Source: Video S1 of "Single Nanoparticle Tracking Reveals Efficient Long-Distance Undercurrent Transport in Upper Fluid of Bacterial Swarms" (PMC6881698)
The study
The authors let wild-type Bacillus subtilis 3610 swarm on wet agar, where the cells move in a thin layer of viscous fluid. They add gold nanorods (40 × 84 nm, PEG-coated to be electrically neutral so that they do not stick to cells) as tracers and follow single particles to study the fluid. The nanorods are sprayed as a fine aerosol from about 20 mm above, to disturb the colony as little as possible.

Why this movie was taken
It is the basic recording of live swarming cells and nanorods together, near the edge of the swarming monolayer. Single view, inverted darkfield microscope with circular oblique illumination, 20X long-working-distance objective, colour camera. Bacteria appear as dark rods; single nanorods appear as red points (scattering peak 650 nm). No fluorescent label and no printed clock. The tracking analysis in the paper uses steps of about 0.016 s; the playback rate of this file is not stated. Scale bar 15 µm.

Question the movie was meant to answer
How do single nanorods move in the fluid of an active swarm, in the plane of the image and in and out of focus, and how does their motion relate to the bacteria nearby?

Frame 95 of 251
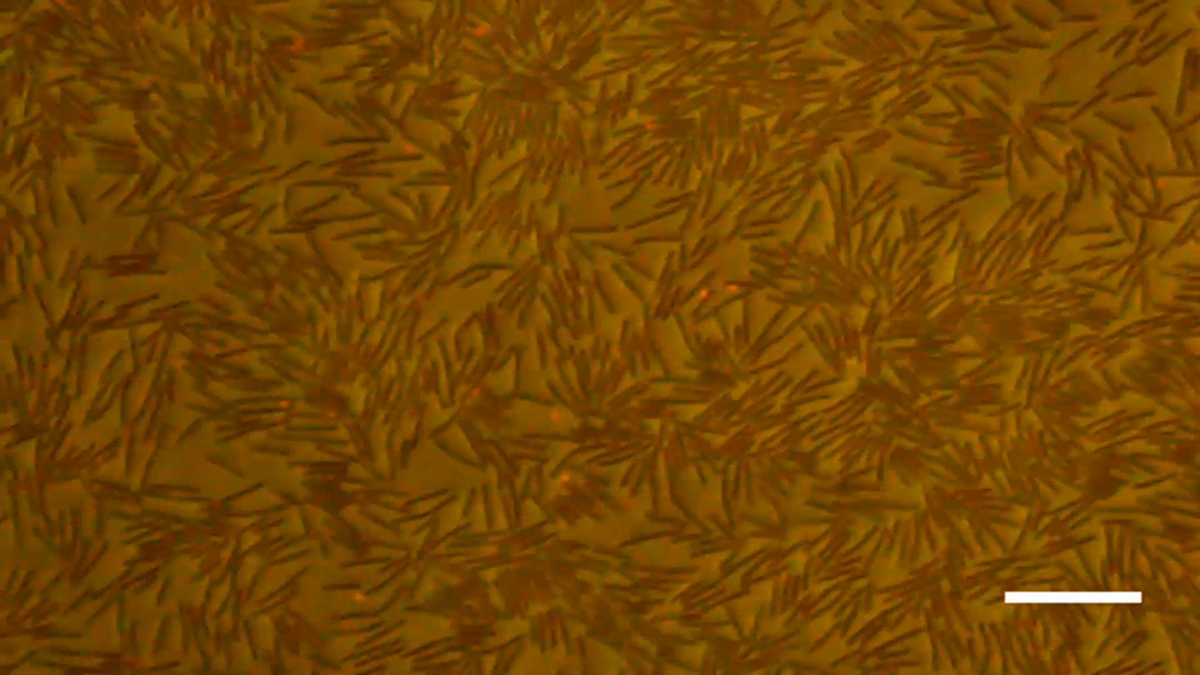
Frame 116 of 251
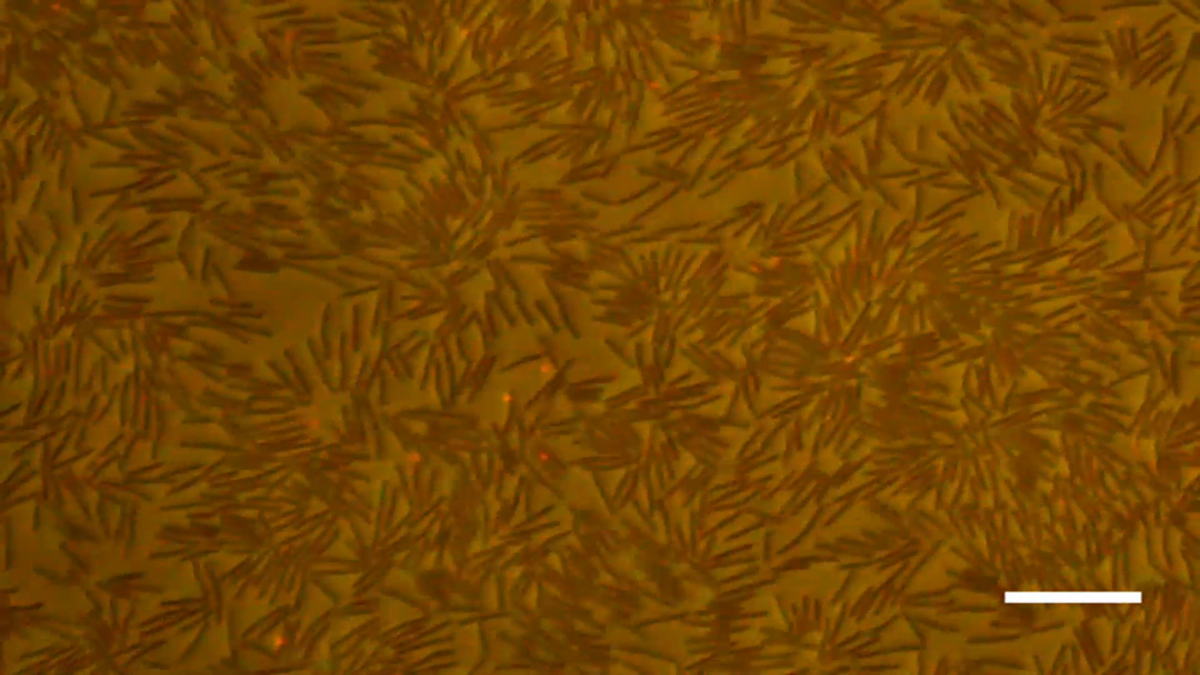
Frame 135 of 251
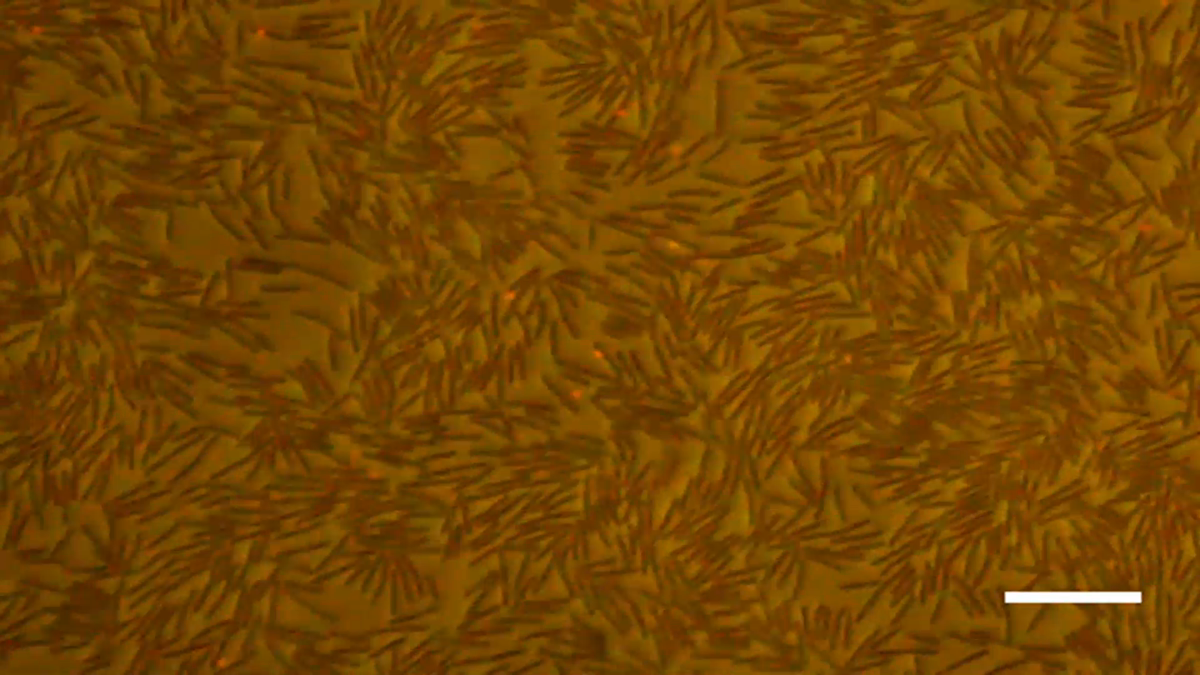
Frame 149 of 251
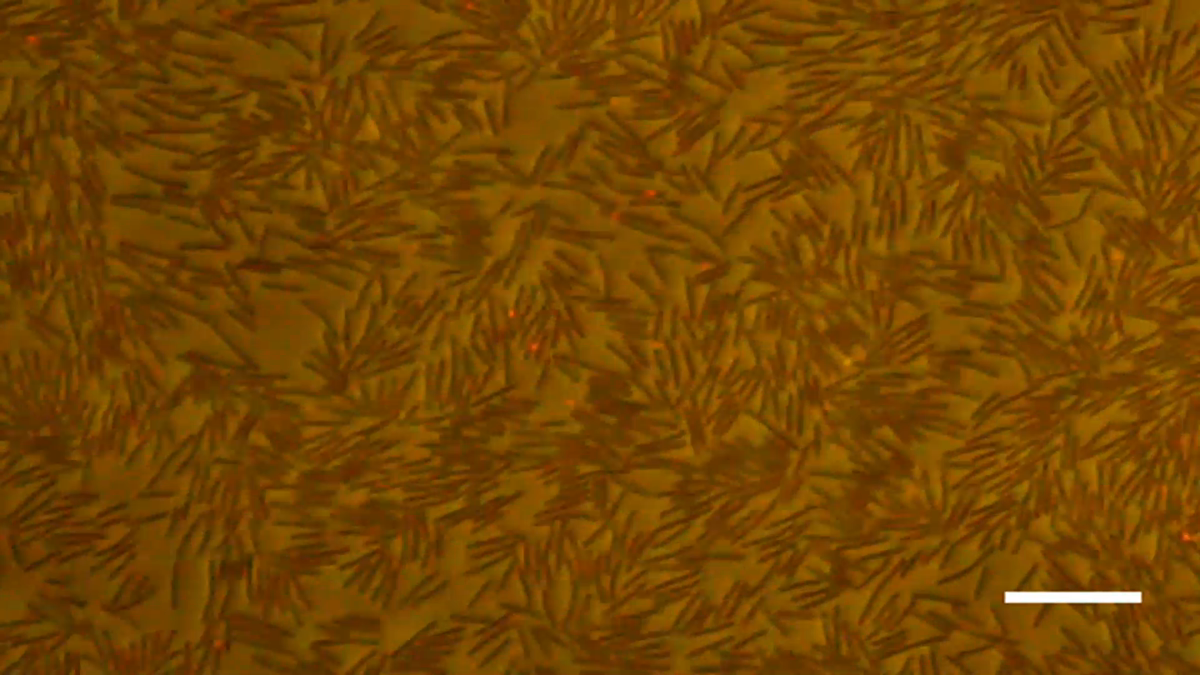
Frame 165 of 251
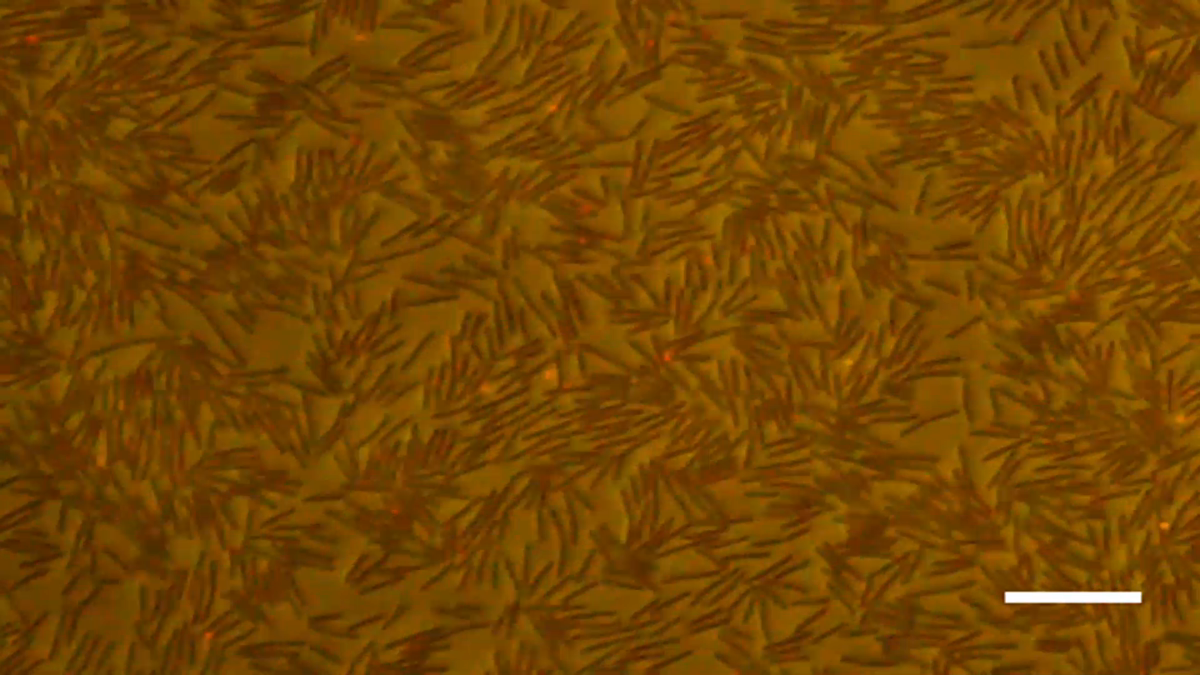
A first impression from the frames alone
Radial fans repeatedly form at or beside the same immobile point, which may anchor them. Frames: the point keeps its position all movie. Cells fan out from it or from a hub a few µm away around frames 93-116, 149-151, 165, 201-208 and 236-243, with other arrangements between. The single-file row at about frame 65 also starts beside it. The notes treated these fans as separate events and used the point only as a position reference. Inference: a tiny obstacle, agar bump or pinned film edge could hold cell tips or split streams, so that fans keep returning to one place. If so, micrometre-scale heterogeneity in the substrate would shape the order of an active swarm. Chance is a real alternative, because fans are common across the field.

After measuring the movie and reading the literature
Bacterial fans around one speck: anchoring not shown
Swarming bacteria fan out around one unmoving bright speck in three spells of a short movie, more than at 99 of 100 other places, but only 1 of 9 fixed particles shows this without a single stuck cell explaining it, so chance or a slow patch is the safer reading and anchoring is untested.

What is untested comes first: nothing here shows cell tips being held at the speck, and no movie contains many identical fixed particles of known depth. Cause is therefore open.

What is seen. In a swarm of Bacillus subtilis, rods keep forming short-lived packs and fans. One bright point, P1, stays fixed while cells stream past. Scoring how well cells point toward every position, with a measure that finds a synthetic fan and is not raised by pasted spots, P1 ranks in the top 0.5% of positions over the movie. Fans centred on it occur in three spells, about frames 110-117, 186-203 and 228-240. Of the five windows listed, two (149-151, 165) show no fan at the point and three hold in part. The wider claim, a hub a few µm away, holds almost anywhere.

Does the speck cause them? Of nine fixed points in three movies, two rank above the 99th percentile. One is P1; the other, a gold sphere, owes its rank mostly to one lingering cell that points at it. The other seven are not enriched, and the nine average the 49th percentile, as chance predicts. Equal hot spots exist without a comparable persistent spot, three episodes is a common count, and frames 1-92 are ordinary.

What speaks against chance. P1 is high in each of the three blocks after frame 92, better than 99.7% of positions, though I chose the blocks after looking. Two of nine above the 99th percentile would be rare (P=0.003, also post hoc), and the six points that may touch the agar average the 67th percentile (P=0.07). Flow is slow at P1 late on, which could be a chance patch or an obstacle's effect. Early and late fan maps agree weakly here (p about 0.03) and clearly in Video S4 (p about 0.001), not in S3; lingering cells or uneven agar could do this without any speck. One argument I first used, that P1's fans are lopsided, failed its control: other hot spots are equally lopsided.

The source paper, with all five main figures and Figs S3-S4 viewed, describes clusters and swirls but no fans at fixed points. The nearest paper opened describes short-lived, moving half-integer defects in these swarms.

Reading: transient fans by chance or local slowness, about 60%; static unevenness, about 20%; anchoring by the speck, about 17%; artefact, about 3%.

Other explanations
1) The speck, or a bump it marks, anchors cell tips (about 17%). For: the 'against' list above; at 186-203 cells radiate on most sides (6 or more of 8 sectors in 12% of frames against 3.7%, 98th percentile). Against: only 1 of 9 fixed points, no excess in frames 1-92, P2 ordinary. Untested: tip contact, depth, nature of the speck.
2) Static unevenness of agar, film or lingering cells, independent of the speck (about 20%). For: early and late fan maps correlate, r=0.12, p about 0.03 in S1 and r=0.23, p about 0.001 in S4. Against: S3 r=-0.01, p=0.52 (another estimate -0.11); S4 has visible lingering cells; no substrate measurement.
3) Imaging artefact (about 3%). Against: paste test, drift, no repeated frames, median subtraction leaves P1 unchanged.

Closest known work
Nearest: PMC11135144 (passages opened): orientation defects in B. subtilis swarms; same organism and director approach, +/-1/2 defects lasting about 1 s, +1/2 cores moving about 10 µm/s. Differs: half-integer, no fixed particle in the passages read. PMC6203773 (passages opened): pillar arrays order vortices in swimming B. subtilis; obstacles shape collective motion; large pillars, not fans. PMC6419441 (passages opened): fixed slow regions of motility-defective cells in swarms; no fans. PMC11623706 (passages opened): swarmer cells immobile where liquid is depleted; sparse cells. PMC6881698: source paper, opened. Left as new: only the unproven recurrence of radial fans at one speck (n=1).

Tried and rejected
One-sidedness of P1's fans as evidence against anchoring: omitting N and NE drops P1 from 99.5th to 79th percentile, but other hot spots behave alike (P1 at the 45th percentile among the top 1% for this statistic), so I withdrew it. By the same logic the stuck-cell explanation of sphere (212,101) in S4 rests on its N sector of 0.53 and a cell visible above it: omitting N gives 93rd percentile, N and S 76th; median subtraction left it at 99.4, and another sphere rose from 83rd to 94th. Spot edges creating order: rejected. Spot brightness tracking fans: r=-0.04. A hub 'within 5-8 µm' as evidence: true almost anywhere.

